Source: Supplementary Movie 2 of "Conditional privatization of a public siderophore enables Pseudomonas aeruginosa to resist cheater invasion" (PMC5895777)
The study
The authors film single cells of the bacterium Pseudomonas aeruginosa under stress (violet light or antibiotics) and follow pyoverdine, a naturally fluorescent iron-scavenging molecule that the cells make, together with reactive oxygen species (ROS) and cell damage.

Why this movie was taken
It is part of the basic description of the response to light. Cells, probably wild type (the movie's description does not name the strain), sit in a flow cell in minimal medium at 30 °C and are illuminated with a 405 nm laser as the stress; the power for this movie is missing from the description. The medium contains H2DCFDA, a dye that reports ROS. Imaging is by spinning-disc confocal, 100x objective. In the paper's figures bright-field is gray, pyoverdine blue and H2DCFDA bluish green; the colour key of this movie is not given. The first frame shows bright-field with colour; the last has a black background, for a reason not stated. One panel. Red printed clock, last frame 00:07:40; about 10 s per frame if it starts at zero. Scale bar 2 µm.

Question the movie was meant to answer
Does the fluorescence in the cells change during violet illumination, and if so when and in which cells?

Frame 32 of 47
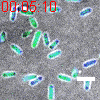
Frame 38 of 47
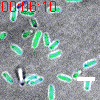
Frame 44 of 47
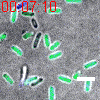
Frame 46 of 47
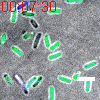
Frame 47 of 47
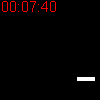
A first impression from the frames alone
DCF is lost, partly regained and, in one cell, lost a second time. Seen: the small rod is DCF-positive at 5:10, loses most DCF by about 5:30, regains patches and then a fuller signal from 6:10 to 6:40, and is nearly dark by 7:00. The rod beside the clock drops by 6:20 and brightens again to 7:30. Known: oxidation of this dye is effectively irreversible, so a fall more plausibly means dye loss than ROS clearance. Inference: the envelope may open transiently and partly reseal, or esterase activity and dye entry may continue in a leaky cell. The second emptying argues against one final lysis step. After it, the small rod shows a pale core inside a dark outline, possibly because cytoplasmic mass was finally lost. DCF loss alone would therefore be a poor marker of death.

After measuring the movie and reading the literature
Stressed bacteria lose dye, then partly refill
Under violet light, 4 of 14 measured bacteria suddenly lost the glow of an oxidation-reporting dye; two clearly and one doubtfully regained part of it, and one of these lost it a second time, for reasons not yet tested.

The decisive tests, a membrane dye in the same cells and dye wash-out, are not available, and the one other-movie test went against refilling: in Movie 6, none of three cells that lost green regained it over 100-120 min. Frames 20 min apart would, however, miss brief refills.

In Movie 2 the reader's observation stands. Of 14 DCF-positive cells measured, four went dark abruptly. The small rod fell from 125 displayed units to 17, climbed to 79, and fell to 8. The rod beside the clock fell from 116 to 23 and returned to 82. The long central rod fell from 187 to 18 and stayed dark. A rod in the lower-left pair fell from 126 to 25 and read 63 in the last usable frame, but it touches a bright neighbour, so this regain is doubtful. Thus two cells clearly regained signal and one lost it twice. Other cells were steady to within 22 units per frame over f35-41, and the bright-field of the small rod did not change. The reader's pale core is not supported.

Oxidized DCF is not readily reduced, so a sevenfold fall in about 30 s, mostly in the last 20 s, is best read as dye escape. Dye was in the medium, so refilling can come from new DCF. If a leak with a time constant of 10 s had stayed open, first-filling rates of about 2.3 units per second would hold a cell near 23 units. The long rod is at that low level; the two refilled cells reached about 80. Leakage therefore fell, or supply rose, several-fold. But refilling was two to three times slower than first filling and incomplete, so full resealing is not shown. All values are display-scaled. Three drops fell in the same frame interval, so a shared trigger is possible.

Movie 6 losses accompany strong propidium iodide, and Fig. 2a shows such cells missing from the DCF panel. Loss thus goes with envelope failure there, and may be terminal.

The paper cites Movie 2 only for ROS appearing within 8 min; I found no mention of loss or refill in the parts opened. The nearest paper opened, PMC8005082, describes violet-light permeability in P. fluorescens populations and cites reversible staining. What remains new is the time course in a few single cells. What follows is modest: in this movie, a single-time DCF reading would miscount cells that had been positive, and loss of DCF alone does not show death. Cause and survival remain untested.

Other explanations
1. Still-leaky cell with raised dye supply or DCF binding inside. For: damaged cells may admit more dye. Against: holding 79 units at a 10 s leak needs about 8 units/s, over three times first filling, and the second abrupt loss then needs another change. About 22%; not excluded.
2. Efflux burst, pH or quenching change that darkens DCF. No test available. About 10%.
3. Quenching by PI, if PI was also in this medium (Methods list both dyes). Against: regain needs PI to leave, and Movie 6 cells show both dyes together before green goes. About 3%.
4. Focus, tilt, clock overlay, palette or tracking. Against: steady neighbours and bright-field, ROI agreement, clock pixels excluded. Confocal focus of single cells is not independently recorded: pyoverdine was already near zero in the small rod, so it is no control. The pair-rod regain may be neighbour bleed. About 4% for the two main cells.
5. ROS clearance: DCF oxidation is effectively irreversible (established knowledge). Under 2%.

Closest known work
Nearest opened: PMC8005082 (passages). 405 nm light on P. fluorescens gives PI uptake with no increased lysis; it cites Kirchhoff and Cypionka (not opened), where red PI staining of Dinoroseobacter reversed within 5 min. Same: violet light, and reversible dye permeability. Differs: population data. Left as new: loss, partial refill and, in one cell, second loss of a trapped dye, followed over time.
PMC5509375 (opened, passages): LL-37 on single E. coli, loss of periplasmic GFP over 2-3 min, then Sytox entry, with ROS probes; no refilling in passages read.
PMC13628624 (opened, passages): single-cell PI entry during photodynamic treatment; recovery only as bulk regrowth.
PMC12663178 (abstract opening only): cavitation permeabilizes E. coli, PI uptake.
PMC6482146 (abstract opening only): PI staining underestimates viability.
PMC5895777 (opened, source): same movie, only DCF gain.

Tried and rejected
Pale core after second loss: not found in bright-field. Global gain or palette change: neighbours steady. Mask drift: ROI sums agree. The small-rod f32 mask (53 px) merged with other pixels and was discounted; tilted-rod tracking failed in a check (mask up to 155 px) and its ROI dip is ambiguous. Pair-rod masks are erratic. Halo of released dye near the long rod: none (1.6, 0.7, 0.0 units in 12 px at f41-43), uninformative at 10 s frames. Pyoverdine as focus control: already near zero. Regain in other movies: 0 of 3 cells in Movie 6. Eight literature searches: no identical case, open-licence titles and abstracts only.

